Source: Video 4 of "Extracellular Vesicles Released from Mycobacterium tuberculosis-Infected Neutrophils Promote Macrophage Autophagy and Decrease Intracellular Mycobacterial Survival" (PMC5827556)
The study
The authors collect extracellular vesicles released by human blood neutrophils that were left unstimulated or stimulated with PMA, the bacterial-type peptide fMLF, or live Mycobacterium tuberculosis (Mtb). They compare the vesicles' physical properties and test their effects on macrophages from the same donor.

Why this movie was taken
It is one of four nanoparticle tracking recordings, one per condition. By caption and file number, this one is the vesicle preparation from neutrophils incubated with Mtb H37Rv (10 bacteria per cell) for 30 min. Vesicles were concentrated from the supernatant by sequential centrifugation, ending at 160,000 × g, and suspended in 0.2 µm-filtered PBS. No cells are being imaged. The instrument is a NanoSight NS300; particles in liquid appear as bright spots of scattered light on a dark field, in greyscale, and no fluorescent label is stated for this recording. Single panel, 640 by 480 pixels, 240 frames, showing 10 s of Brownian movement. No scale bar or clock is visible.

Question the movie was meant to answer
How many particles are in this preparation, and how do they move and vary in appearance?

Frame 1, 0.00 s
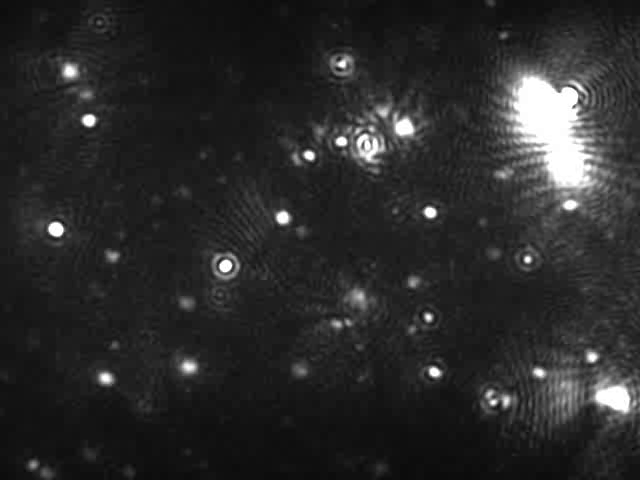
Human neutrophils shed membrane-bound vesicles, by budding from the plasma membrane or by releasing vesicles formed inside the cell, and these carry proteins and lipids that neighbouring macrophages can bind or take up. Contact with Mtb engages phagocytic and pattern-recognition receptors, which in other work changes how many vesicles neutrophils release and what they carry. Here the cells are gone: the recording samples what they left in the supernatant after 30 min with bacteria, now suspended in PBS. Nothing is being secreted, so any motion should be passive. Water molecules jostle each particle, and smaller ones diffuse faster, which lets their tracks report hydrodynamic size.

The suspension starts out sparse and very mixed. Roughly 30 to 40 particles are distinct, with fainter ones behind them, and most are well separated. Scattering rises steeply with size, so the range from dim specks to saturated spots probably reflects vesicles of different sizes, although depth contributes, since ringed particles lie out of focus. The huge elongated scatterer and the smaller one below it are too bright for typical single small vesicles; they are probably aggregates, large debris or possibly bacterial material. Without a label, scattering cannot separate neutrophil vesicles from protein clumps or Mtb-derived particles, and one frame cannot yet show diffusion.

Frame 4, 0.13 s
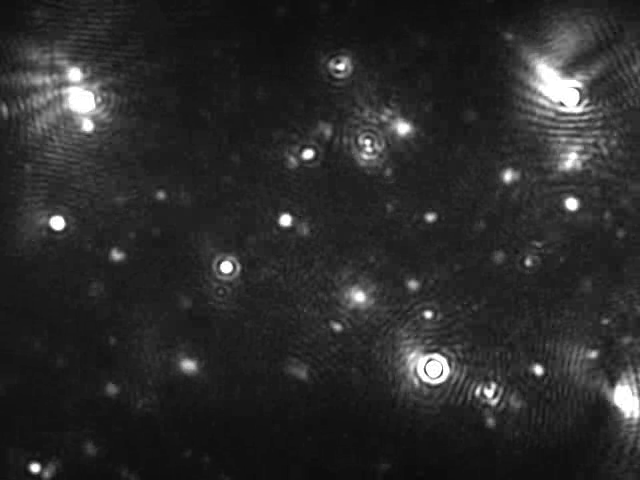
The particles are diffusing passively, with no sign of directed motion. Over 0.13 s most shift only slightly, and in different directions: one bright particle on the left moves up while one near the lower left moves down and sideways. There is no clear shared drift, though the interval is too short to size them.

Scattered light changes far more than position. A dim particle in the upper-left group becomes saturated, an elongated one in the lower half suddenly flares into a large ringed spot, and the huge scatterer loses much of its glare while the round particle at its edge hardly moves. Fast tumbling of irregular particles, such as vesicle clusters or debris, probably contributes, since a uniform sphere would scatter the same at any orientation. Movement in depth or interference between neighbours could do the same. My earlier link between brightness and vesicle size therefore needs weakening: single-frame brightness is a poor size measure, and flickering also makes instantaneous counts uncertain.

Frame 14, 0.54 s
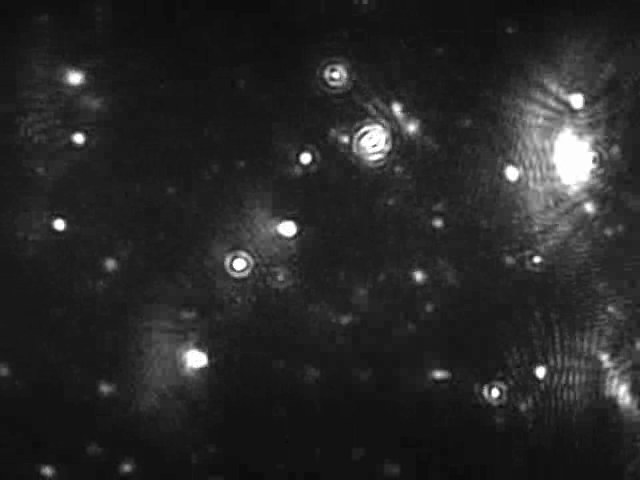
The particles keep diffusing passively, and over 0.4 s their steps begin to separate from one another. The ringed particle left of centre has moved clearly to the right, another near the lower left has also moved right, and one at the far left has hardly shifted. Others go up, down or left, so shared drift is small. A few steps cannot rank their sizes, because even identical particles take steps of different lengths.

Tumbling now looks the likelier cause of the flicker. The lower scatterer drops from a saturated ringed spot to a dim, elongated one, flares again for about 0.2 s, then dims, while its position changes little. Repeated reversal in place fits an irregular particle rotating better than one leaving focus. In water a half-micrometre sphere should reorient in roughly 0.05 s and a one-micrometre sphere in roughly 0.4 s, so this is probably a large vesicle cluster, debris or bacterial fragment, if tumbling is the cause.

The huge glare has not travelled: the upper scatterer dimmed as its neighbour below flared. Calling that neighbour smaller, from brightness alone, was therefore unsafe.

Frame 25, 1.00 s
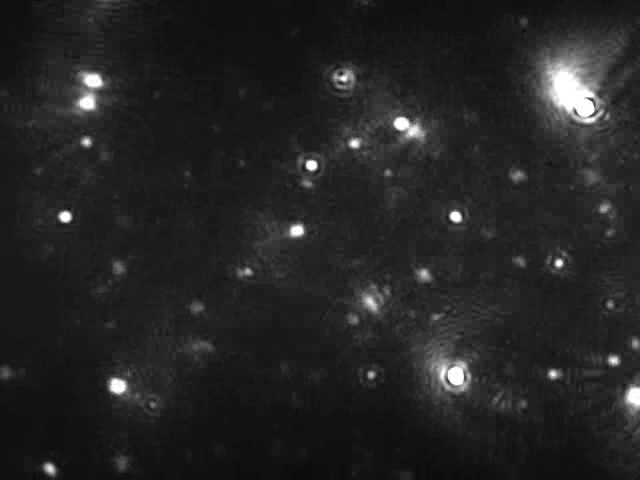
The particles are still diffusing passively, but the fluid is now also carrying them. About four in five of those that can be followed end to the right of where they were, including the steady ringed one near the top. The shared drift, too small to separate from random steps over the previous 0.4 s, has become clear; it amounts to roughly 2% of the field's width per second, about a fifth of a typical single-frame Brownian step. Slow flow or convection is likely, and it must be subtracted before steps are used for sizing.

Brightness changes within tenths of a second and particle by particle. The ringed particle left of centre vanishes, returns and vanishes again, whereas the one near the top stays nearly constant, so lamp-wide flicker is unlikely. Tumbling of aggregates or other irregular particles remains probable. The huge glare again moves between neighbours: the lower scatterer fades in place as light flares around the upper one.

Right of centre, two spots repeatedly appear and fade close together, perhaps a vesicle doublet, though two free neighbours would look similar. One frame would therefore undercount particles.

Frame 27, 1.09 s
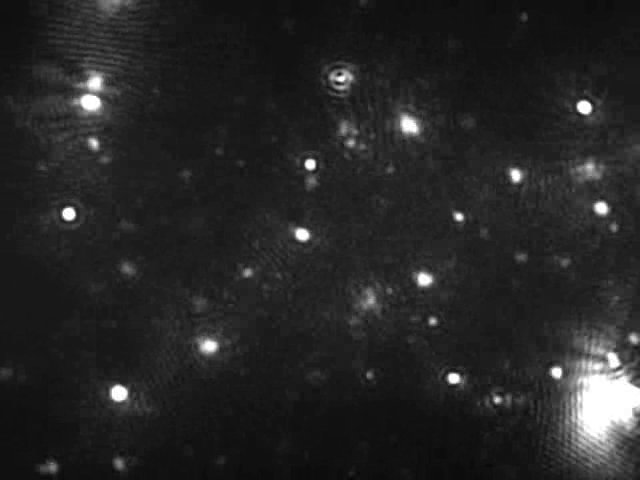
Particles in the vesicle suspension keep diffusing passively. Over 0.09 s their small steps are mixed: one at the far left moves right and up, the bright lower-left one moves down, and the ringed one near the top shifts slightly left. The slow drift seen over longer intervals is lost within Brownian steps here.

The strongest scattering again changes without travel. The elongated scatterer at upper right goes dark within about 0.05 s, leaving its round neighbour in place, while a particle already present at the right edge flares enormously. Huge glare is therefore not peculiar to the upper-right pair, as I implied earlier; several large or irregular particles probably scatter strongly only at certain orientations. They could be vesicle clusters, debris or bacterial fragments.

Fringes spread from the flare across its neighbours, one of which dims and then brightens. Interference probably adds to tumbling there, so particles near a strong scatterer are especially hard to count.

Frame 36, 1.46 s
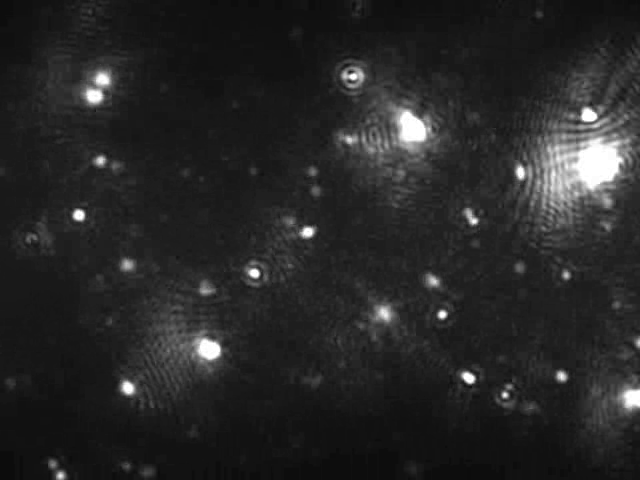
Diffusion continues on top of a slow bulk flow. Over 0.37 s about four in five of the traceable particles end up to the right by differing amounts, including the ringed one near the top and the dimmer ones lower right, while a few hardly advance. That strengthens the case for convection, with Brownian steps spreading individual tracks.

Some bright particles switch between one spot and two. The one at lower right of centre splits into a pair by 1.26 s and looks nearly single again at 1.34 s; another right of centre behaves similarly. Breaking and rejoining this quickly is unlikely. These are probably elongated or clustered particles, or close neighbours, whose parts alternately dominate the scattered light; interference can also split a spot, so the lobe spacing is not a size.

At upper right the elongated scatterer is now only a dim spot beside its round neighbour, and the two stand side by side. It is the scatterer below them that flares, almost in place, between 1.42 and 1.46 s, consistent with orientation-dependent scattering. The elongated one therefore stays quiet while a neighbour erupts, which suggests that each flares on its own.

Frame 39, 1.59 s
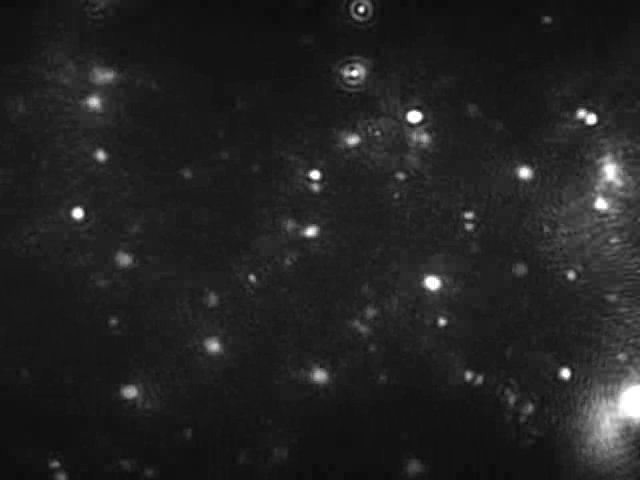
Particles keep diffusing, and over 0.13 s random steps hide the slow rightward flow: only slightly more of those that can be followed end to the right than to the left, and vertical steps are mixed.

The lower of the upper-right scatterers stays saturated until 1.55 s, then drops to a dim patch by 1.59 s. The elongated scatterer and its round neighbour above it remain visible as small spots throughout, so the flare belongs to the lower particle alone. A particle at the lower right edge grows brighter meanwhile. Such unsynchronised flares suggest that large or irregular particles each turn through strongly scattering orientations, though interference could also contribute.

The doublet right of centre becomes one spot and then two again, the single spot lying where its upper lobe was. One lobe therefore faded rather than the two merging. At upper centre, by contrast, a saturated particle resolves into two spots whose gap widens over three frames, so these may be separate neighbours drifting apart or the ends of a turning aggregate.

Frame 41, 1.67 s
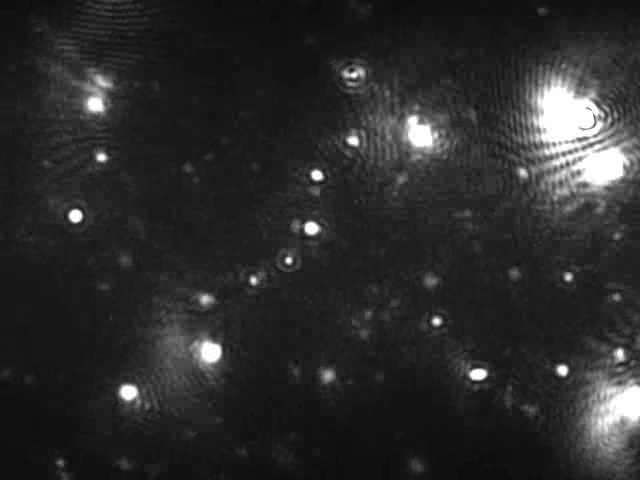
The particles keep diffusing passively, with scattering changing much faster than position. Over 0.08 s their steps are mixed, several of them leftward, so the slow rightward flow is again hidden within Brownian motion.

The elongated upper-right scatterer flares between 1.63 and 1.67 s, its round neighbour still in place, and the particle just below saturates with it. Two neighbours brightening together is harder to explain by independent tumbling, which my last note favoured; light from one flare interfering with its neighbour's may contribute. Lamp-wide flicker remains unlikely, because the ringed particle near the top stays steady while a saturated one right of centre dims in place.

The upper-centre pair dims together, then its lower spot saturates. My suggestion that these spots were drifting apart now looks weaker: brightness probably shifted between parts of one turning aggregate or two overlapping neighbours. The doublet right of centre nearly disappears, so a count from this frame would miss it.

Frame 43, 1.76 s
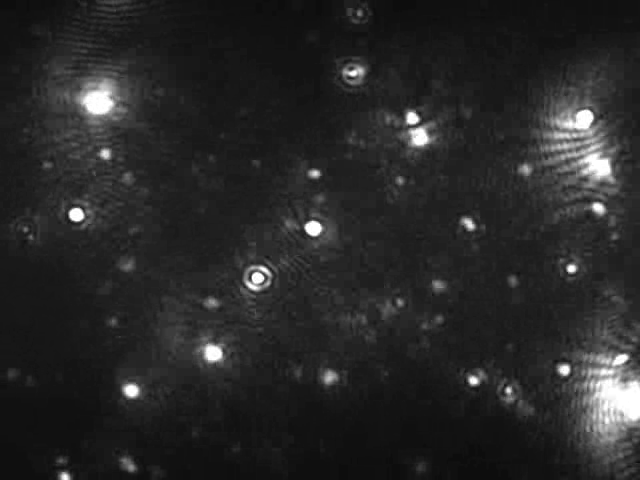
The particles diffuse passively, and the slow rightward flow shows only weakly over 0.09 s: barely more than half of those that can be followed edge right, with mixed vertical steps.

The upper-right flares are now separating in time. The elongated scatterer goes dark by 1.72 s while the particle below stays saturated, then shrinks by 1.76 s, exposing another particle beneath it. Coupled brightening, which I raised last time, is therefore weakened, and separate tumbling regains weight, although fringes still cross both.

Other particles blink for a single frame. Bright ones at the lower left and lower right almost vanish at 1.72 s and return close to their old positions, while the upper-left pair brightens, so lamp flicker is unlikely. Single-frame blinks suit tumbling bodies of about half a micrometre or less, which should turn in hundredths of a second; slower flares would suggest something nearer a micrometre, if tumbling is the cause.

The doublet right of centre reappears, confirming that the previous frame undercounted.

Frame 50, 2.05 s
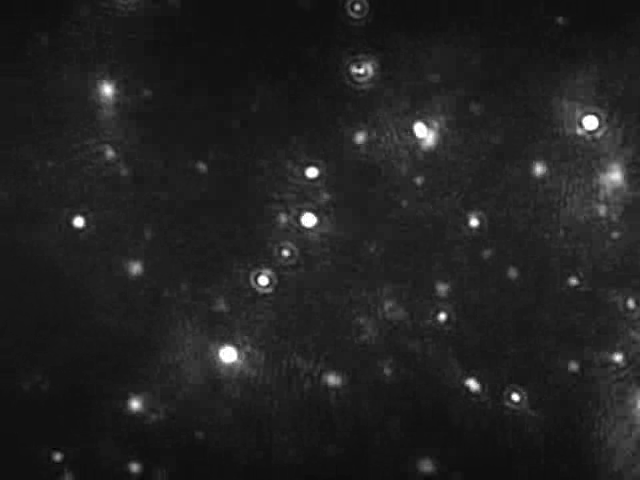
The vesicle suspension keeps diffusing passively on the slow rightward flow: most particles I can follow end up to the right, though the bright one near the centre moves left and up, showing Brownian steps can still outweigh the drift.

The upper-right scatterers mostly take turns. The elongated one flares at 1.80 s, its lower neighbour at 1.84 s, and the elongated one again by 1.92 s; both are bright at 1.97 s, and both collapse by 2.01 s. The round particle beside them stays bright throughout, so it is probably more compact or nearly spherical. The right-edge flare also fades, by turning or partly leaving the field.

The upper-centre pair exchanges brightness while keeping a similar diagonal axis. If these were the ends of one tumbling aggregate, that axis should swing, so my aggregate reading weakens: interference, or two neighbours flickering separately, fits better. The ringed particle left of centre nearly vanishes at 2.01 s and returns, so a single-frame count would have missed it.

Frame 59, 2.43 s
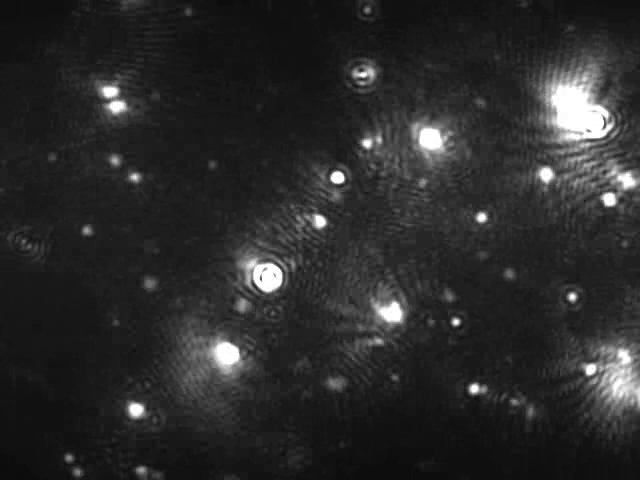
The suspension keeps diffusing on its slow rightward flow, now apparently with a downward component: most particles I can follow end up right and slightly down. Unequal shifts fit random steps on a shared drift; the upper of the two bright central particles moves far, while the saturated one at lower left barely moves.

At upper right the round particle shrinks to a small streak by 2.18 s, then recovers beside its elongated neighbour, which erupts from 2.30 s. I was too quick to call the round one compact or nearly spherical; it may be irregular and turning, or affected by interference with its neighbour. The upper-centre pair's axis also steepens between 2.18 and 2.26 s before the spots fuse into one glare, so a turning aggregate is again plausible.

The ringed particle left of centre nearly disappears at 2.18 s, then saturates by 2.43 s, as a faint patch below centre flares. Faint particles can therefore be strong scatterers in waiting, so neither brightness nor one-frame counts are reliable.

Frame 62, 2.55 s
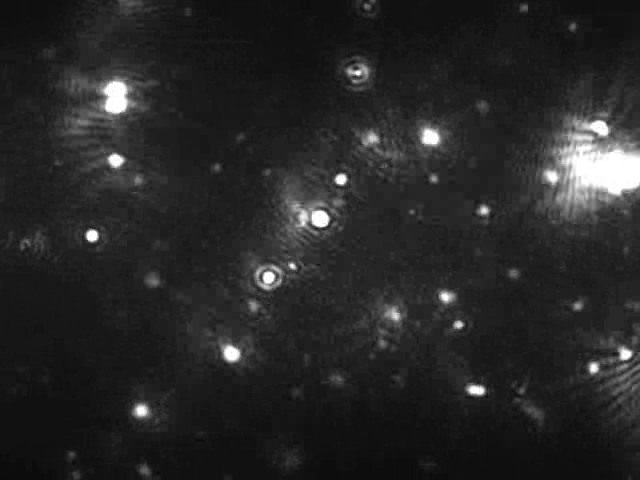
The particles keep diffusing passively while the flow carries most of them rightward, although the ringed one near the top steps left. Vertical steps are mixed, so the downward drift I proposed last time looks weak and may have been chance.

Strong scattering shifts between particles that barely travel. At upper right the elongated scatterer dims by 2.47 s as the lower scatterer of the same group, modest at 2.43 s and now carried close to the right edge, flares hugely and hides its neighbours. The elongated one brightens again at 2.51 s and collapses by 2.55 s while the lower flare persists. The two are probably separate large or irregular particles turning independently, as their earlier turn-taking suggested.

The patch below centre is bright, dim, bright and dim in successive frames. Changes this fast fit tumbling of particles a few hundred nanometres across or interference, and may be undersampled at this frame rate. The upper-left pair saturates, nearly merges, then separates along a steeper axis. That fits a turning aggregate, but two neighbours stepping independently would look the same.

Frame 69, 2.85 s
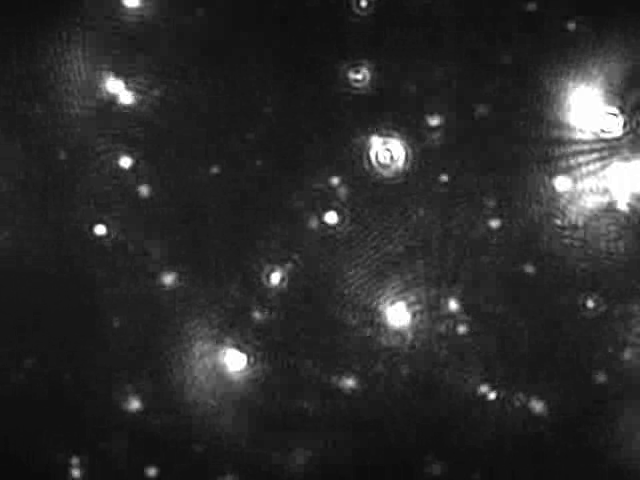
Most of the particles keep moving right on the bulk flow, with vertical steps still mixed. A few move left, including one just above centre and one at lower left, so Brownian steps remain comparable to the drift over 0.3 s.

The two spots right of centre stay visible together for several frames, and their gap widens by more than half between 2.59 and 2.76 s along a nearly unchanged axis. A bound vesicle doublet, which I suggested earlier, is now less likely; two neighbours diffusing apart fit better, although a doublet tilting in depth could also appear to lengthen.

The right-edge scatterer collapses by 2.64 s, flares again by 2.76 s and is still bright when its upper neighbour erupts at 2.85 s. Such irregular repeats fit large particles tumbling independently, though their overlapping fringes still allow interference. The upper-left pair nearly merges, then reopens along a diagonal axis, again compatible with either a turning aggregate or separate neighbours.

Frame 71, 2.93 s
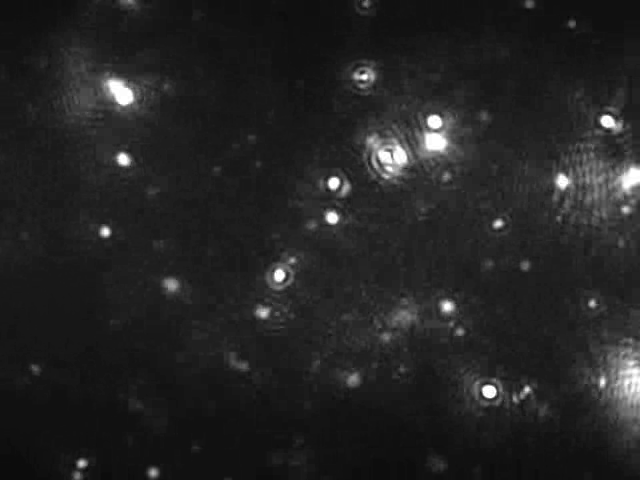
The particles diffuse passively with mixed steps over 0.08 s; the ringed particle near the top and the far-left one step right while others go left, so the slow flow shows only weakly.

Strong scattering is redistributed much faster. The saturated lower-left particle collapses within one 0.04 s frame to a dim, elongated patch, and the one below centre fades over two. Meanwhile a faint patch at upper right of centre becomes saturated beneath a brightening neighbour, and a new flare grows at the right edge. Opposite changes at the same moment exclude lamp flicker and fit irregular clusters, debris or bacterial fragments tumbling, with interference still possible.

The upper-right and right-edge flares stay saturated at 2.89 s, then shrink together by 2.93 s. That is less neatly independent than I proposed, though chance coincidence is plausible. Their collapse exposes a small particle that the glare had hidden, so flares can lower counts of nearby vesicles.

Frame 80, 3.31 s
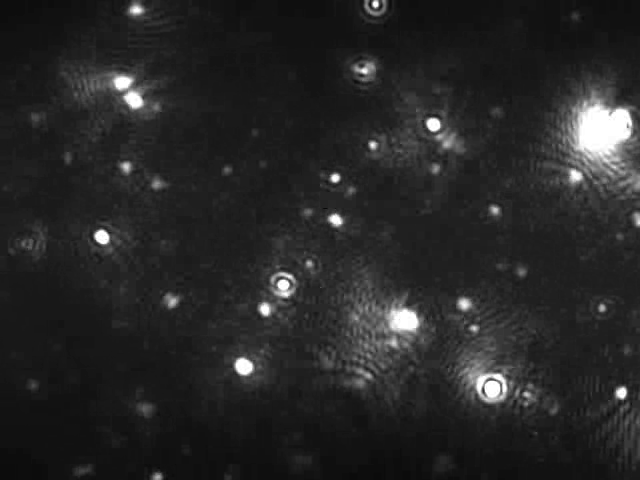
The particles keep diffusing on the slow rightward flow: most I can follow end up to the right with mixed vertical steps, while a few, such as one at far left, move left.

The doublet right of centre brightens as two spots, fades almost out as both dim together by 3.18 s, and returns mainly as one. The gap also narrows, so my case for neighbours diffusing apart is weaker; a bound pair tilting or interference fits about as well.

By contrast, at upper right of centre the lower of two bright particles drops to a faint patch between 3.26 and 3.31 s while its companion stays bright, so those two probably flicker independently.

The elongated upper-right scatterer flares at 3.10 s, shrinks to a compact spot by 3.18 s and flares again at 3.31 s, consistent with tumbling. At upper centre the glare fades, leaving a separate small particle visible beside it. A count therefore needs particles followed across frames.

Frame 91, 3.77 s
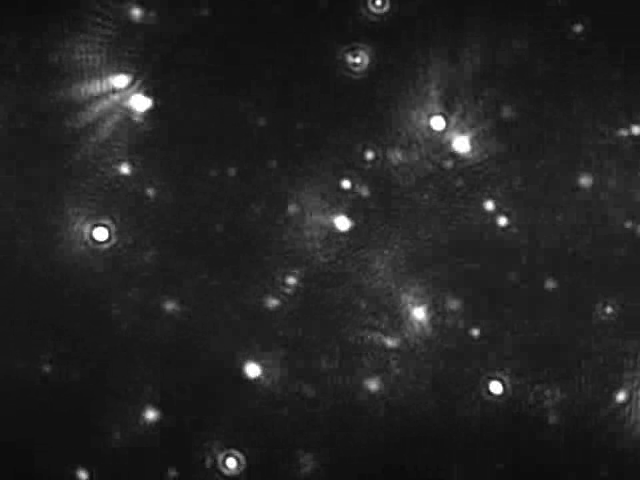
The particles keep diffusing on the slow rightward flow: most I can follow end up to the right, the dim one at far right especially far, while the ringed one near upper centre goes left and up. Another climbs into view at the lower edge and develops rings, so the sampled population is also turning over at the field's borders.

The doublet right of centre exchanges brightness between its spots, and its gap widens steadily by roughly a third from 3.39 s while its axis barely turns. A freely tumbling bound pair should swing, so the balance tips back toward two neighbours, probably still close because diffusion has had little time to part them.

The elongated upper-right scatterer collapses by 3.51 s just as the particle below centre peaks, erupts again, then fades by 3.77 s to two weak spots near the edge. Nearby fringes vanish with it, so the fringes came from its scattered light; the pair is probably drifting out of view.

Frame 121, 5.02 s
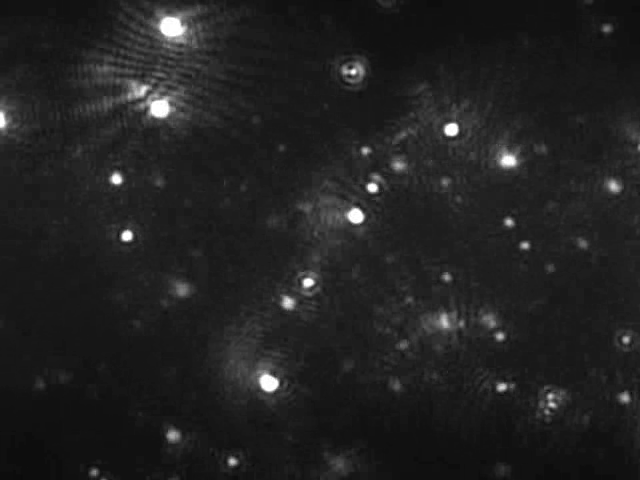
The suspension keeps diffusing while the flow renews its sampled population: most particles I can follow move right, though one at upper left goes left. The elongated upper-right scatterer keeps flaring at the edge, around 4.10 to 4.18 s, at 4.27 s and last at 4.44 s; it then slides out of view with its round neighbour, as my last note expected, while a bright particle enters at the opposite edge. A total count therefore exceeds the number in view at any moment.

The two bright particles at upper right of centre roughly double their gap, so they are probably unbound neighbours. The doublet right of centre is less clear: its spots dim, take turns and dim again, and its gap peaks near 4.18 s, then shortens and holds. My "steadily widening" gap has not continued; close neighbours still fit, but a loosely linked pair remains possible.

The scatterer below centre is bright for most of 4.18 to 4.69 s, dipping briefly at 4.52 s, then fades to a diffuse patch, while a faint lower-right patch becomes ringed and multi-lobed, probably an irregular cluster turning or out of focus.

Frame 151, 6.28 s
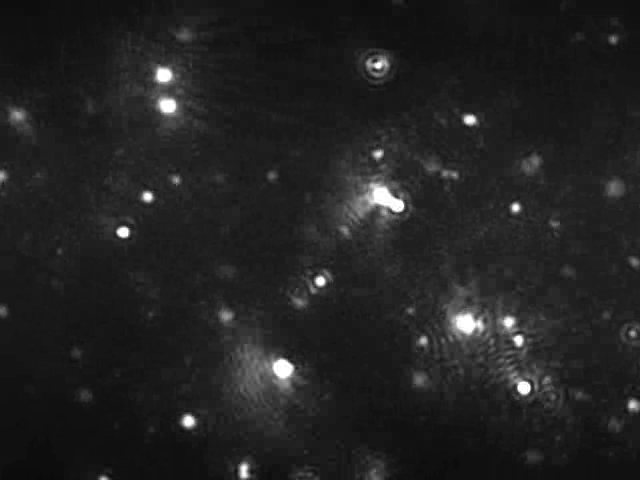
The flow keeps carrying diffusing particles rightward and renewing the sample, though the bright one at middle left ends slightly left. A scatterer at the left edge flares repeatedly, moves further into view and fades to a dim patch by 6.28 s.

The two bright central particles draw together, nearly merge near 5.65 s, stand apart on a very different axis, look single again around 5.94 to 6.03 s, then show two lobes, still close. That fits two particles passing, perhaps at different depths, or a brief contact; lasting aggregation is not shown.

At upper left, a faint patch beside a bright particle becomes one of two bright spots. The scatterer above them dims, erupts from about 6.1 s and collapses to a smudge within a single frame by 6.28 s. Brightness is switching among fixed neighbours, so linking bright spots across a long gap would invent a large jump.

The faint spot at lower right flares into a ringed glare at 5.44 s, around 5.75 s and again from 6.07 to 6.19 s, collapsing between flares within a frame or two. It blinks rather than rising slowly, so tumbling of an irregular particle or interference fits better than slow movement into focus.

